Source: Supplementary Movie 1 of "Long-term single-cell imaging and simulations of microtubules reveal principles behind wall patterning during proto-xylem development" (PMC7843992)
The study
The authors use Arabidopsis seedlings carrying an inducible form of VND7, a master regulator of proto-xylem (water-conducting cell) fate. Dexamethasone switches it on, so that epidermal hypocotyl cells, which normally do not make secondary walls, start to trans-differentiate. They film cortical microtubules, which guide cellulose deposition, in single living cells, and compare this with computer simulations.

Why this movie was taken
It is the long, low-temporal-resolution recording meant to follow the whole microtubule array of one cell over hours. Microtubules are labelled with mCHERRY-TUA5 (a tubulin; bright in greyscale). Single panel, spinning disc microscope. Recording starts about 11 h after induction. The stated interval is 30 s, for more than 4 h; the printed clock (h:m:s) runs from 00:00:00 to 04:23:00, counted from the start of filming. About half of the 528 frames seem to be duplicates, so the effective step in this file may be nearer 1 min. Scale bar 2 µm according to the movie description.

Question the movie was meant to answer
Does the arrangement of cortical microtubules change over these hours after induction, and if so, how, where and when?

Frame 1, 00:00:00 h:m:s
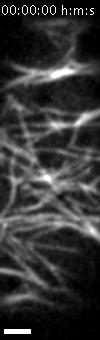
Just beneath the plasma membrane of this hypocotyl epidermal cell, cortical microtubules form a flat, membrane-attached array, seen here through mCHERRY-tubulin. In plant cells generally, these polymers grow and shrink at their ends, are nucleated largely from existing microtubules by γ-tubulin complexes, and are trimmed by katanin severing at crossovers. Shallow-angle encounters bundle neighbours; at steep angles the newcomer either crosses over or undergoes catastrophe, and a crossover can be severed later (PMC11811878). Cellulose synthases follow these tracks, so the array's layout determines where wall is laid down. In proto-xylem, microtubules gather into regularly spaced transverse bands, with the gaps between them cleared. These bands template the secondary-wall thickenings that keep water-conducting vessels from collapsing. VND7 imposes that programme here, and the film asks how an existing array becomes banded.

About 11 h after induction, the array is still mostly a mesh: through the middle of the cell, microtubules cross at many angles and meet in a bright knot, where several probably overlap. Yet it is uneven. A few thick, roughly parallel bundles run across the strip, presumably transverse to the cell's long axis, and a nearly microtubule-free patch lies between two of them. These could be incipient bands and a gap, but one frame cannot distinguish that from chance bundling or cortex curving out of focus, particularly near the dim ends.

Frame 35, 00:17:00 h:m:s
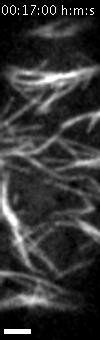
The array has largely replaced itself in 17 minutes, too fast for its layout to reflect a fixed pattern yet. The central knot and mesh thinned progressively, and by now few microtubules remain in part of that region. Probably shrinkage, perhaps helped by severing, outpaced new nucleation there.

Loss is not confined to unaligned polymers: the lower transverse bundle, strong until about 8 minutes, thinned and broke up, leaving mainly a segment on one side. Meanwhile a thick, steeply oblique bundle appeared at the cleared region's flank and extended at roughly 1 µm/min. That is slower than typical single plus-end growth, so several staggered microtubules may be advancing together, though drift into focus could contribute.

The transverse bundle near the upper end stayed in place while its strands rearranged, making it the best candidate for an early band. The bare patch beside it, which I suggested might be an incipient gap, was crossed by oblique microtubules within minutes, so it was not stably cleared.

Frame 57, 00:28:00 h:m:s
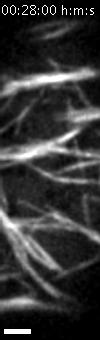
The array is starting to sort into bands in the upper half of the cell, while its lower half stays oblique. The bundle I singled out as a candidate band held its position as its splayed strands drew together, and by 28 minutes it is one compact rod. A similar condensation happened near the cell's middle, where a loose mesh around 20 minutes became a near-transverse bundle, though it still forks. Shallow-angle microtubules probably zippered together as unaligned ones shrank.

Between these two bundles, oblique microtubules persisted until about 26 minutes, then mostly vanished within two minutes, consistent with rapid depolymerisation, possibly after severing. The gap is not empty: a short bundle on one flank is now nearly transverse.

Lower down, the thick oblique bundle parted by 19 minutes; its upper piece advanced slowly and frayed into a fan of diagonal strands. Bundling alone, then, does not make a band. Given earlier turnover, the upper pattern could still be transient.

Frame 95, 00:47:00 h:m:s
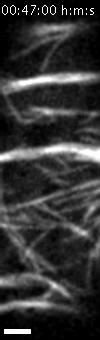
The banded layout is consolidating in the upper half, and transverse order has begun to replace the oblique array near the lower end. The mid-cell bundle lost its fork: one branch dimmed, was a stub by 34 minutes and then vanished, which suggests shrinkage more than zippering. The remaining strands broadened around 40 minutes, then tightened into a continuous rod across the imaged strip. New growth along existing polymers could be reinforcing it.

With the neighbouring upper bundle also still in place, these two look less transient than I suggested. The space between them is still contested: oblique microtubules crossed it around 40 minutes and were largely lost by 47, leaving a thin transverse bundle.

Lower down, the oblique strands persisted past 40 minutes, then shortened and thinned. A transverse bundle, strengthening from about 34 minutes, now lies beside the lowest one, although its end still bends obliquely. Between these two regions, crossing microtubules remain a mesh, so ordering is local rather than cell-wide.

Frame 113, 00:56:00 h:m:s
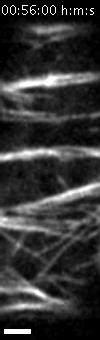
The cell's array is now spreading bundling into the mesh below the mid-cell band, while gap microtubules in the upper half keep arriving and being lost. Several loosely parallel strands in that mesh gathered into one thick bundle by about 54 minutes, probably by zippering plus new growth along them. It is still tilted, and forms a wedge with a second, near-transverse bundle below it. A stout oblique segment nearby had gone by 53 minutes.

Higher up, a near-longitudinal microtubule bridged the upper band and the thin bundle below it at 50 minutes, retracted toward the band by 53, and was gone by 56. Another, crossing the gap above the upper band at 54:30, vanished within 90 seconds. Gaps thus seem to be kept sparse by rapid loss rather than by exclusion of new polymers; shrinkage fits the retraction, although severing could contribute.

The upper and mid-cell bands held position, but the mid-cell one thinned and splayed on one side, so its consolidation is not steady. Near the lower end, two bundles still converge obliquely.

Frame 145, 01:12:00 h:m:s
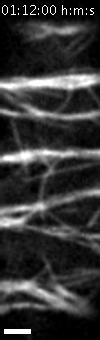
The cell is clearing a new gap below the wedge, so band-gap order now reaches further down, though the bundles bounding that gap remain tilted. Oblique microtubules that filled this region at 56 minutes were fewer and shorter by 64, and by 66:30 most had gone; loss probably outpaced replacement. Bundling did not advance equally: the thick tilted bundle I described loosened into several strands and is thinner now, while the wedge's lower limb tilted the other way, leaving a sparser space between them.

The upper band thickened. Strands splaying from one side of it met the thin bundle below, which strengthened and persists, perhaps through growth or nucleation along the branch. That bundle may be a band in its own right, rather than debris in a gap.

The mid-cell band frayed on one side as near-longitudinal microtubules crossed it around 64–66 minutes, then recompacted in place by 72. It thus appears to recover from disruption, although fresh crossers still link it to the wedge. Near the lower end, the bundles remain an oblique, converging fan.

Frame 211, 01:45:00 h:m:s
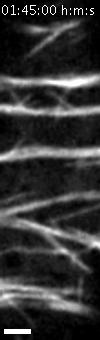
The cell has turned the thin bundle below the upper band into a band of its own, so the upper half now holds three roughly transverse bands, about 2 and 3 µm apart. That bundle was arched and tangled with the upper band's strands at 72–83 minutes, then thickened and straightened by about 100, probably through capture of shallow-angle microtubules and growth along it.

The bands hold position while gap microtubules turn over. Curved microtubules below the mid-cell band at 78–83 minutes had gone by 89. Crossers between the second and mid-cell bands kept appearing until about 103: two from the second band met in mid-gap, reached the mid-cell band and were lost within about a minute, leaving only short stubs by 105. Loss seems to outpace replacement there.

The gap I described below the wedge was not stably cleared: microtubules refilled it by 89 minutes. The wedge's lower limb splayed, then recompacted by 95, but still feeds an oblique branch into it, perhaps by branching nucleation. Near the lower end, the converging fan became flatter, more parallel strands, so ordering there is improving but lags.

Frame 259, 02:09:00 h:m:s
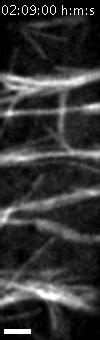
The cell keeps its three upper bands in place, but their polymer content fluctuates, so position is proving steadier than mass. The second band, which I called a band of its own, became diffuse at about 117–121 minutes and reformed as a much thinner rod by 125, suggesting net shrinkage or loss of bundled members. Meanwhile, the upper band splayed on one side into several strands that reach toward it, perhaps by branching nucleation or unzippering. From 127 minutes a near-longitudinal strand grew out of the upper band, passed across the second band within 30 seconds and spanned to the mid-cell band by 128:30. Its tip advanced at roughly 2–3 µm/min, compatible with plus-end growth, so the second band did not stop it.

Below the wedge, the oblique branch and other gap strands were lost by 113 minutes. Crossers then reappeared at 117, had mostly gone by 121, and returned, again favouring loss over exclusion. The wedge itself persists, though its lower limb is now flatter and dimmer.

Near the lower end, the improvement I reported did not last: parallel strands converged into a bright oblique, crossing bundle by 117–125 minutes, then began fraying.

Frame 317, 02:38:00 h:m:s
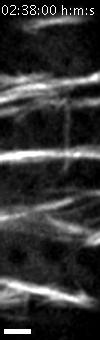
The cell can rebuild a band in place, but neighbouring bands are not all equally independent. The mid-cell band lost about 60% of its polymer signal on one side between 02:18 and 02:28:30, while the upper band and the wedge's upper limb stayed bright, so defocus is an unlikely cause. That side recovered to about three quarters within six minutes, and by 02:38 the band is a compact rod at the same position, probably through regrowth and nucleation along surviving microtubules.

The second band fared worse: from about 02:18 crossers tangled it with the upper band, and it reformed diffusely, its distance from that band falling from about 2.2 to 1.6 µm. I called it a band of its own; it may instead be merging. From one bright point on it, two microtubules grew to the mid-cell band at 02:30–02:33, perhaps from a shared nucleation site. One was lost by 02:36:30; the steeper still bridges the gap, so not every crosser is short-lived.

The wedge is coming apart. Its lower limb lost its connection at the vertex by 02:30, leaving a frayed fan, and its upper limb then thinned. The gap beneath stayed sparse, its crossers lost within minutes. Near the lower end, the crossing bundle resolved into one tilted rod, frayed, then recompacted, still not transverse.

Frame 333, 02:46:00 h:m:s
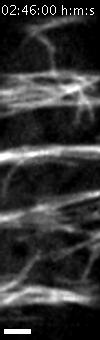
The cell is merging its second band with the upper one, which fits my suspicion that the second was not independent. Strands splayed across the space between them by 02:39:30 and kept rearranging, so both now belong to one broad, loose mesh, although the second band's lower edge remains transverse. Two new branches from a bright crossing point enter the gap below, perhaps nucleated there or growing through it.

The mid-cell band again acts as the stable neighbour. The near-longitudinal crosser that had bridged the gap above it for some seven minutes broke at about 02:40: its upper part was mostly lost within a minute, while its lower end, already past the band, advanced to the wedge by 02:41. That fits severing, or minus-end loss, behind a still-growing plus end. The remaining piece had gone by about 02:43. Other strands now bridge the uppermost gap, extending from its bundle within three minutes.

The wedge's upper limb recovered as a continuous, tilted bundle. Below it, oblique strands re-entered the sparse gap, while the lowest rod splayed and re-bundled into a flatter arch.

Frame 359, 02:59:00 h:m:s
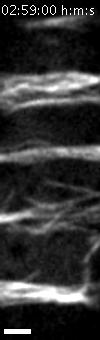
The cell is compacting its array at both ends while the wedge region loosens again. The mesh joining the upper and second bands drew into tighter strands from about 02:50. By 02:59 a dark slit separates a thick upper bundle from a thin, smooth transverse rod only about 1 µm below it, roughly half their spacing at 02:15. The two sites have therefore converged, though they have not yet become a single bundle. The branches below them were gone by 02:48.

In the uppermost gap, the crosser broke mid-length by 02:48, suggesting severing, and the gap was clear by 02:54:30. Below the mid-cell band, a straight crosser reaching the wedge at 02:54:30 had vanished by 02:57, again favouring rapid loss. The mid-cell band held position but became broader and dimmer.

The wedge's upper limb, continuous until 02:54:30, then frayed into oblique strands. The lowest bundle thickened and flattened to nearly transverse, probably by bundling plus growth, now the clearest band-like order there, though a kinked crosser reaches it.

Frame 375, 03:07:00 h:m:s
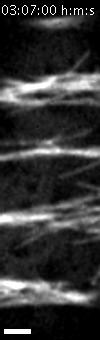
The cell now treats its array as four or five fixed sites where polymer survives, separated by gaps that microtubules enter but rarely hold. In the uppermost gap, two parallel oblique microtubules appeared within 90 seconds, reaching about 4 µm by 03:03, consistent with plus-end growth. Only a stub remained by 03:05:30, so they probably underwent catastrophe and shrank.

The upper band's strands crossed and condensed into a thick bundle, while the thin rod below dimmed and joined it on one side. This favours one wide, split band over two separating ones, though the slit persists.

The mid-cell band narrowed again into a bright rod. From 03:03 a shallow branch rose from it, perhaps by branching nucleation, and it remains faintly visible.

The wedge's frayed strands became more parallel, suggesting partial realignment, but still fan out on one side. The lowest bundle held position while loosening into several strands, and its kinked crosser largely disappeared.

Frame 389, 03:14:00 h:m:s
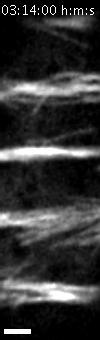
The cell keeps sending microtubules out of its bands into the gaps, and most are lost within a few minutes, so the bands may be supplying the crossers as well as surviving them. A curved microtubule appeared from the upper band by 03:11:30, already about 3 µm long, consistent with branching nucleation or escape of a bundled plus end; it shrank within a minute and only short oblique strands remain there. Another left the lowest band around 03:09:30 and was gone two minutes later.

The mid-cell band was met by several oblique microtubules at 03:08–03:08:30, was clear of most by 03:09:30, and is now a thicker, brighter rod. Two of its strands were separate at 03:13 and closed by 03:14, suggesting zippering, probably with added growth. Its shallow branch above did not persist: it was lost by 03:10:30, and another grew from about the same place by 03:11:30 and has changed length since. Low-angle escapees are thus also lost, but one site seems to renew them, perhaps by repeated nucleation or rescue of a short remnant.

The upper band's lower rod dimmed further as a new slit opened along its upper edge, supporting one wide band with shifting strands. The wedge remains a broad oblique fan, so the partial realignment I reported did not progress.

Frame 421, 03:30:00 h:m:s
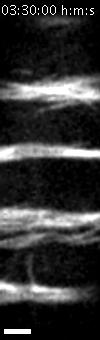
The cell has now turned the wedge, its most disordered site, into something band-like, leaving four roughly transverse bands about 4.5–5.5 µm apart below the dim uppermost bundle. The wedge's oblique fan persisted until about 03:19:30, became a tangle by 03:22, then lost its oblique members and settled into two near-parallel bundles by 03:30. That sequence fits selective loss of steep strands plus zippering and regrowth along survivors, so the realignment I called stalled was only delayed.

Gap entry continues from both sides. One microtubule rose from the lowest band at 03:21:30, reached the wedge by 03:22 and was gone by 03:23. Another hung down from the wedge's lower bundle, spanned to the lowest band by 03:29:30, and by 03:30 only its lower part is left, attached to that band; severing or minus-end loss could do this.

The upper band's lower rod was absorbed by about 03:24:30, supporting one band, which now lies about 0.7 µm nearer the mid-cell band than the upper one did at 02:30. New strands splay from it at 03:30. The mid-cell band stayed in place; its shallow branch had gone by 03:16, and short successors on the same flank each lasted under about three minutes, so low-angle escapees are cleared too.

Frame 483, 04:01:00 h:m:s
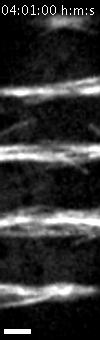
The cell is now maintaining its pattern more than making it: four transverse bands keep their positions and 4.5–5.5 µm spacing for half an hour while their microtubules continue to turn over. In the wedge-derived band, the lower bundle faded on one side by 03:40:30, returned as tilted strands by 03:45:30, was partly lost again, then reformed straighter by 03:56 and closer to its partner. This suggests repeated loss and regrowth, with zippering narrowing the site into one band.

Escape has not stopped. Microtubules up to about 4 µm long entered several gaps around 03:40:30, but most were gone five minutes later. Low-angle strands recurred just below the mid-cell band from about 03:41:30, so either clearance is weaker or supply is greater there. In metaxylem, MIDD1 recruits kinesin-13A to depolymerise microtubules in wall pits (PMC3865431); a similar local destabiliser could act here, but this film cannot show it.

The bands themselves stay plastic: the upper one narrowed, while the mid-cell and lowest ones partly split into two strands.

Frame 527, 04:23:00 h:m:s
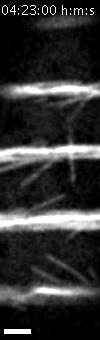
The cell ends the recording with its four bands in the same places, about 4.5–5.3 µm apart, and their members mostly drawn tighter, although the gaps are never empty. The wedge-derived band lost much of its lower bundle by 04:08:30, was tangled again at 04:15:30, and is now one thick rod, probably through regrowth and zippering. The upper and mid-cell bands also compacted, while the lowest dimmed on one side.

The bands do not block steep microtubules, and one shows a whole growth cycle. It left the wedge-derived band at about 04:16:30, grew at roughly 2.5 µm/min straight through the mid-cell band, and reached the upper band by 04:19:30, about 8 µm long. Its base had already come off its parent band and crept after it. The leading end then shrank back to a short remnant beyond the mid-cell band by 04:21:30, and regrew through that band by 04:22:30, which reads as catastrophe and rescue. Oblique strands above the lowest band turned over at least twice in the last four minutes rather than lasting.

Over these hours, a mixed mesh became spaced transverse bands through repeated local loss and rebuilding, the wedge region last. Such bands would guide secondary-wall cellulose, which this film does not show.

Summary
VND7 has probably pushed this epidermal cell toward proto-xylem fate, and its cortical microtubules reorganise while turning over continually. About 11 h after induction the array is a mixed mesh with a few transverse bundles. It first loses transverse order, until about 00:12, then gains it. By 00:28–00:47 the upper and mid-cell bundles had compacted and held their sites, while oblique microtubules persisted below. A second band grew between them by 01:45, weakened by 02:05, then converged on the upper band, their spacing falling from about 2.2 to 1.1 µm between 02:15 and 03:00, and was absorbed by about 03:24:30. The tilted, two-limbed wedge below came apart around 02:30–02:38 and became band-like only by 03:30. From then until 04:23 four transverse bands kept their places, 4.5–5.5 µm apart, despite local loss and rebuilding.

Microtubules kept entering the gaps, and most were lost within minutes, though one bridged a gap for about seven. Net loss in gaps, with bundling, growth and probably nucleation in bands, could together produce this pattern. Severing is inferred. Catastrophe and rescue are read from one microtubule that grew, shrank and regrew at the end. Such bands would guide secondary-wall cellulose, which was not imaged.

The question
Yes: the arrangement changes from a crossing mesh to spaced transverse bands. A transverse-order score (1 = all transverse) for the strip rises from about 0.25 at 00:12 to 0.9 by 04:12. The change is local and asynchronous: the upper half reaches 0.82 by 00:36, when the wedge region is at 0.13; the wedge reaches 0.87 only by 03:36. The lowest site flattened by 02:59. Frames 00:00, 00:56, 02:38, 03:07 and 04:23 show the sequence.

The movie answers how, where and when clearly for this strip of one cell, but the mechanism only partly. Without an uninduced cell, it cannot attribute the change to VND7. Frames are distinct at 30 s steps, enough to follow some isolated gap microtubules at 2–3 µm/min, but too coarse to resolve nucleation or severing reliably, or ends inside bands. The dim ends of the strip remain uncertain.

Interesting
First, band position outlasts band content. The mid-cell band lost about 60% of its signal on one side by 02:28:30 and largely recovered in place within six to ten minutes. Surviving microtubules may seed regrowth, or a membrane or wall cue may mark the site; ROP domains are proposed for proto-xylem, and nucleation complexes shift from gaps to bands as bands emerge (PMC11811878). I am confident of the recovery, not the cause. Test: ablate or briefly depolymerise one band while imaging a nucleation marker and cellulose synthase.

Second, spacing may be corrected by merging or competition. The extra band, 2–3 µm from its neighbours, was absorbed, and the resulting band lies about 0.7 µm nearer the mid-cell band than the upper one had, leaving more even gaps. This is one event, so confidence is low. Test: track many cells and ask whether closely spaced bands merge more often than chance predicts, including in simulations with limited tubulin.

Third, gaps admit microtubules, and bands do not stop steep ones: one about 8 µm long grew from one band through the next by 04:19:30. Yet late in the film gap patterns are nearly forgotten within three to four minutes, while band patterns are still correlated after ten. Clearance may therefore depend on local shrinkage or severing rather than exclusion. I am moderately confident. Test: faster imaging with EB1 and katanin markers, plus katanin or kinesin-13A mutants.

